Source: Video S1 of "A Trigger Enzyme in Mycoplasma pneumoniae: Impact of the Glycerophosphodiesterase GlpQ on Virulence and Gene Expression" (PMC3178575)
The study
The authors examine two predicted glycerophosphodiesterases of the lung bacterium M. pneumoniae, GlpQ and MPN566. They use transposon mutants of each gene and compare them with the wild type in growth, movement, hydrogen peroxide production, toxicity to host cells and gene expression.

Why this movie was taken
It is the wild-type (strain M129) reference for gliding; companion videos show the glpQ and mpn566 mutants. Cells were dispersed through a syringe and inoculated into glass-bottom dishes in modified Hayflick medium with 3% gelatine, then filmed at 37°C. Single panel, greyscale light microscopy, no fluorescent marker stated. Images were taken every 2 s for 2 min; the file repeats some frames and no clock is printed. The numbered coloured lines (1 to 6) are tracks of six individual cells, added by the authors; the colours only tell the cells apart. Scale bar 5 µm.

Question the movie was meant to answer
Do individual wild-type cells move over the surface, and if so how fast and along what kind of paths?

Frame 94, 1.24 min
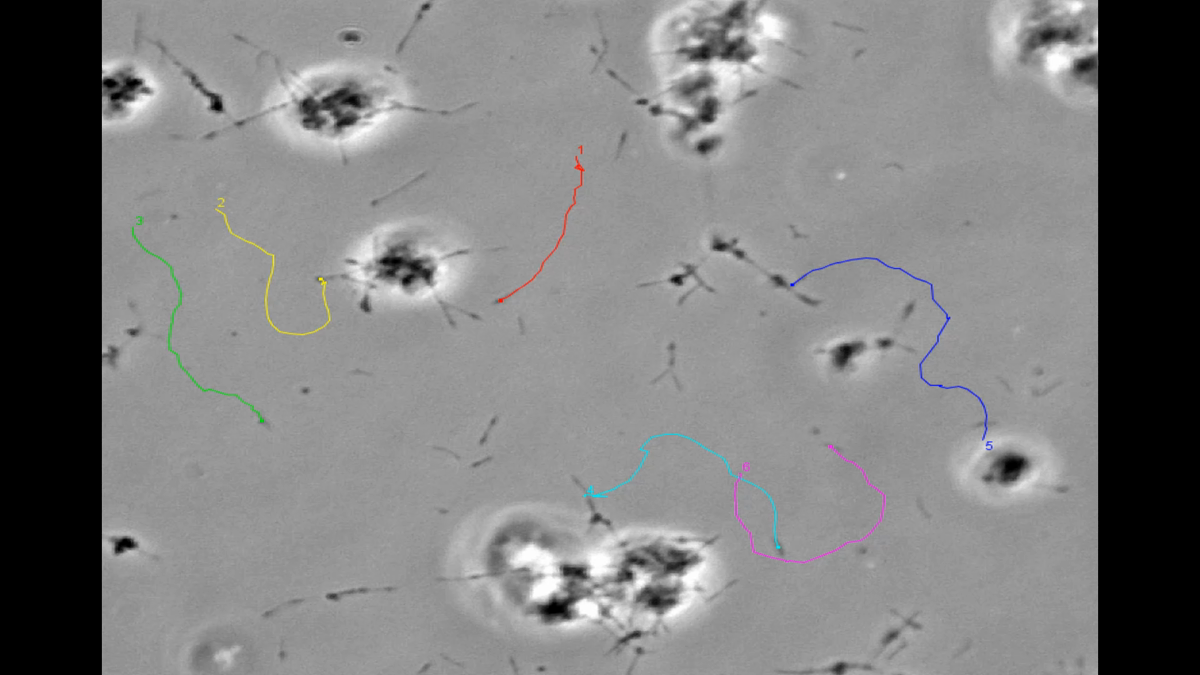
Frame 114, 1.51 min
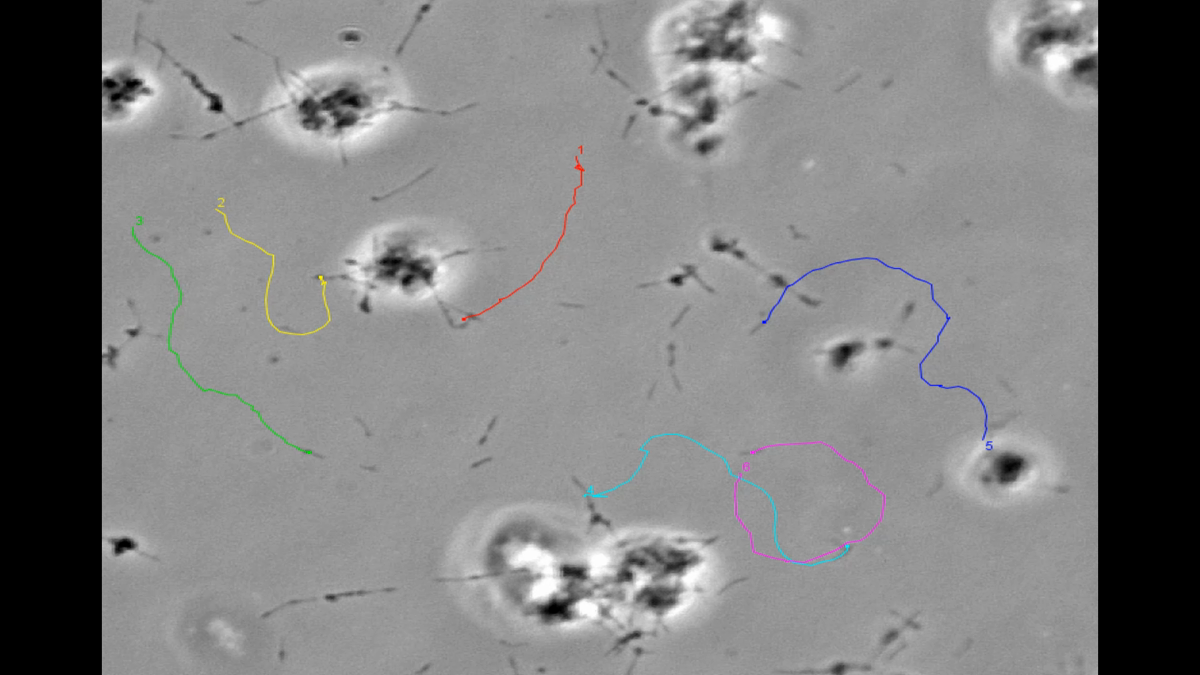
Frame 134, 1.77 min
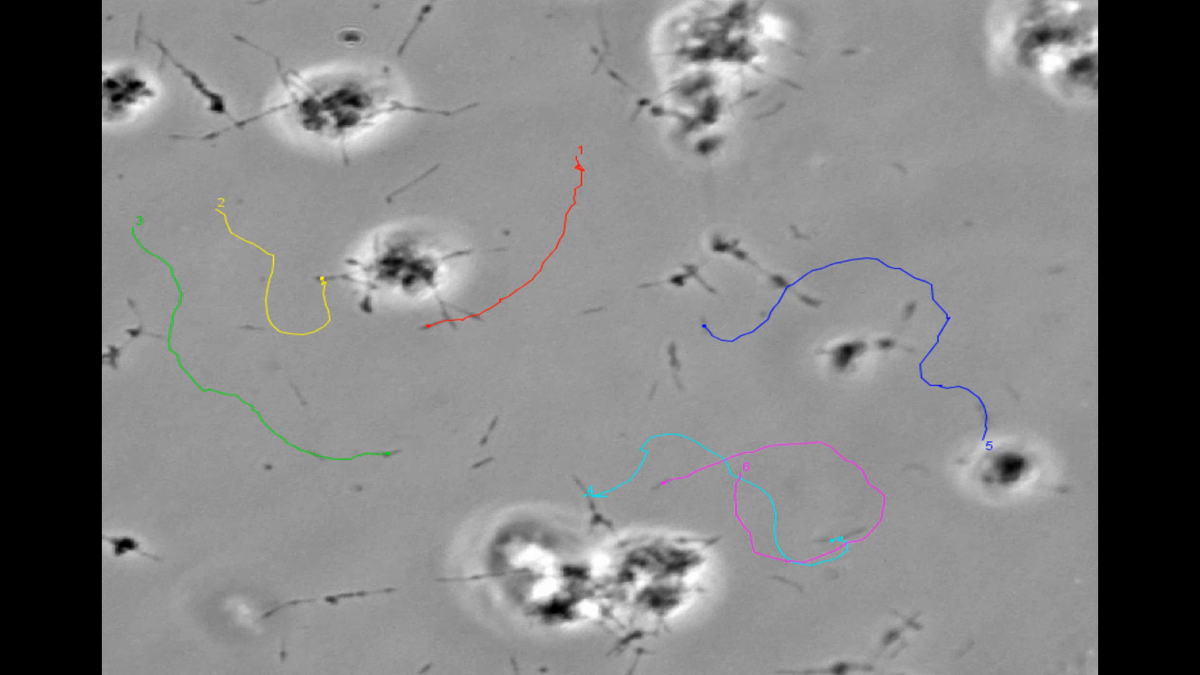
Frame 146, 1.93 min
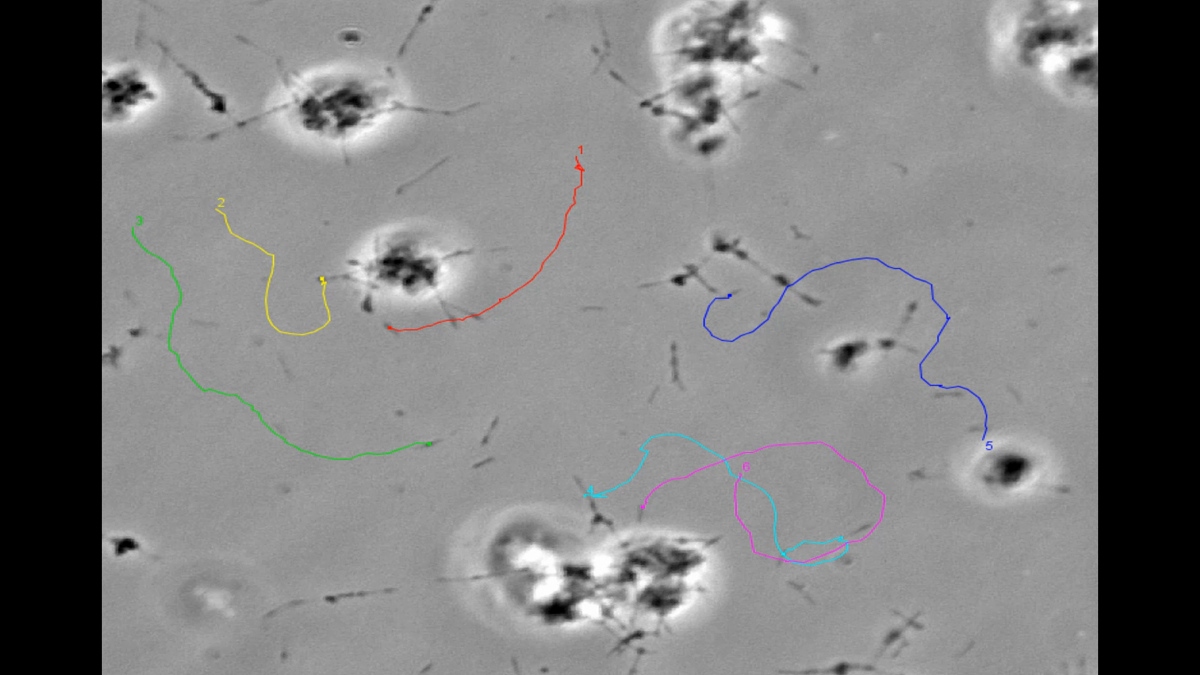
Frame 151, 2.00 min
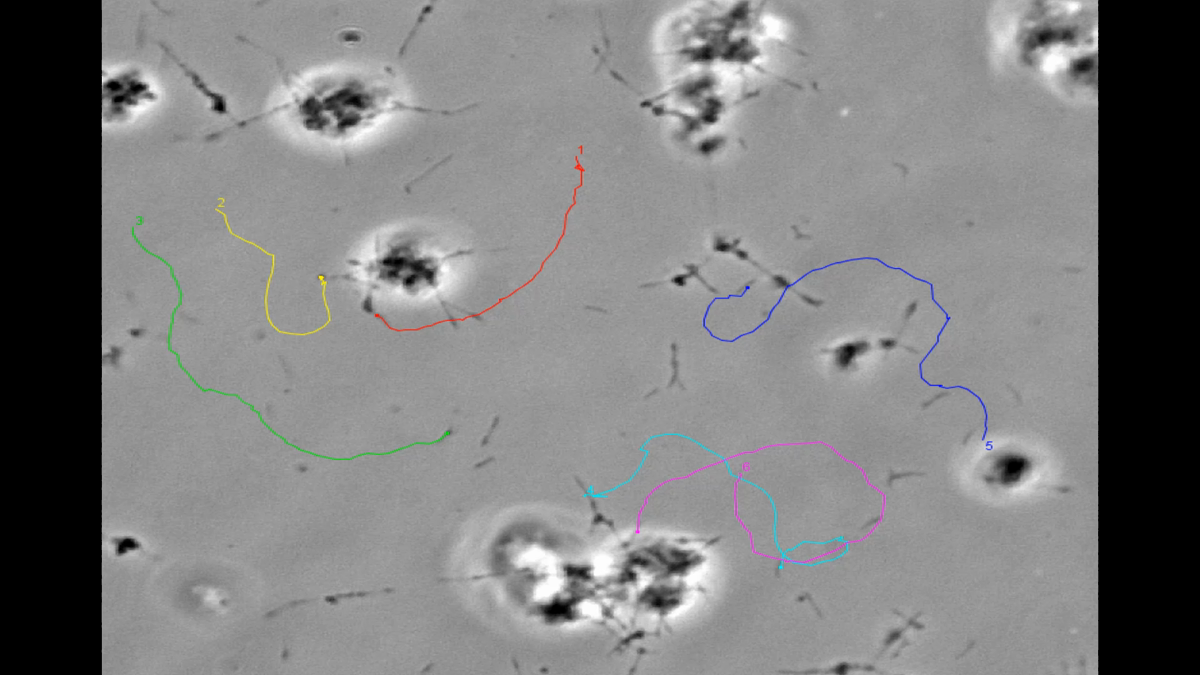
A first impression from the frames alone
A stable Y-shaped group sheds one arm, takes in a newcomer and shows a fork again. Seen: the Y keeps its shape and place until about 1.36 min. By 1.43 min one lower arm lies apart from the junction, while a new rod appears near the opposite end but does not yet visibly touch it. The rod meets the upper arm by about 1.53 min and aligns with it, the stem looks thickened, and a fork is visible again by about 1.93–2.00 min. The released arm stays close by. Inference: this may be exchange of cells in a small group, or a branched dividing cell whose daughter pulled free. Release apparently before contact argues against simple collision. Known: gliding is thought to help daughters separate in M. pneumoniae.

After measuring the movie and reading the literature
A gliding cell moves between small bacterial groups
In a Mycoplasma pneumoniae film, one arm of a still, Y-shaped group glides free, and about 13 seconds later a cell that had left one group and crossed a second reaches the Y, glides along its stem and pushes its front out at the base, making it look forked again.

What cannot be tested comes first: without a membrane or DNA label, phase contrast cannot tell touching cells from one branched cell, and the film ends before the newcomer stays or leaves.

Mycoplasma pneumoniae glides with a terminal organelle in front, and gliding is thought to help daughters separate. In this wild-type film a small Y-shaped group sits still while other cells glide past. One Y was followed, with one release and one arrival.

The observation holds. There are 61 real images 2 s apart; a slow drift was removed. The left arm stays at the junction for 78 s. At 80 s its inner end has pulled away and its outer tip is bent; by 82 s it is free and turned by nearly 30 degrees. Its peak step, 0.31 um/s, matches the paper's gliding speed. It then rests about 30 s. Neighbours do not jump and the Y does not recoil. I infer tip-first gliding.

The newcomer is 2.2-2.5 um away at release and overlaps the Y only at 94 s, so it did not knock the arm off. Subtracting the earlier Y shows one rod turning onto the stem, sliding along it at 0.20 then 0.09 um/s, and putting its front out at the base by 116-120 s. The second fork is this front beside the original right arm.

Tracing backwards adds what the reader missed. The same rod sat in another group until 48 s, crossed a second, paused with its rear against it and broke off at 82 s. It was found in every image from 50 to 92 s, though its measured darkness varies near the clumps. As it left the first group, a neighbouring body shifted 0.22 um and returned once it was free. That suggests elastic adhesion, but it is one event.

Components recur in both other films: a separation and a slide along a still rod in the glpQ mutant, and in the mpn566 mutant two cells that meet, take nearly the same path and part. One wild-type cell crossed a still rod without aligning, so alignment is not obligatory.

The interpretation is partly supported: arrival of an independent cell is clear; whether the departing arm was a separate cell or a daughter is open.

The paper reports only speeds and tracks; Figure S2 is fixed material. Motility-driven separation is established. I found no account of cells passing between groups, but the oldest film papers were out of reach. I rate it a new case of known behaviour.

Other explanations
1. Last step of division, daughter pulling free (about 35%). For: arm joined 78 s, slight lengthening before release, motility-driven separation is known (PMC8475190, PMC2759538), similar split in S2. Against: no thread or recoil seen; contact alone also makes branched groups here. Not separable.
2. Arm knocked off by the newcomer (under 5%): 2.2-2.5 um gap. The newcomer breaking from the second group and the arm letting go both fall at 80-82 s; one coincidence, no visible link.
3. Passive swing or flow (about 10%). For: stops after about 1 um. Against: steady for 78 s, outer tip leads, neighbours still.
4. Newcomer only crossing the Y, not joining (open, about 50%). For: slides the whole stem, front emerges; the S2 cell left its rod. Against: slows to 0.05-0.09 um/s on the stem. Film ends.
5. Newcomer is two different cells before and after the clumps (about 10%). For: measured darkness varies. Against: tracked in every image, old site empties.
6. Video artefact (under 2%): repeats and drift handled.

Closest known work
Nearest opened: PMC2759538 (M. genitalium), which states, citing Hasselbring 2006 PNAS (not opened), that M. pneumoniae cells stop while the organelle duplicates, then the old organelle resumes gliding, and that gliding segregates the new one before cytokinesis. Same: motility separates joined parts. Differs: one dividing cell. PMC8475190 (opened): motility seems to be the primary force for cytokinesis in M. pneumoniae. PMC4923136 and PMC8498583 (opened, passages only): gliding and stall force; no cell-cell exchange in my keyword passages. PMC8481357 (abstract only; Flavobacterium): whole microcolonies move and merge. Left as new: one cell passing between three groups, with a group-mate tugged and returning. Bredt 1968 and Radestock and Bredt were out of reach and may describe it.

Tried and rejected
Stage jolt or splice as cause of release: rejected. Newcomer touching before release: rejected by the gap. Stem thickening as growth: rejected, the added darkness slides along. Released arm returning to form the late fork: rejected, it stays separate to 120 s. Recoil of the Y on release: none, bead positions agree within about 0.4 px. Box centroid for the right arm failed (NaN); axis fit used. My first draft's statement that S3 lacked clear encounters was wrong.

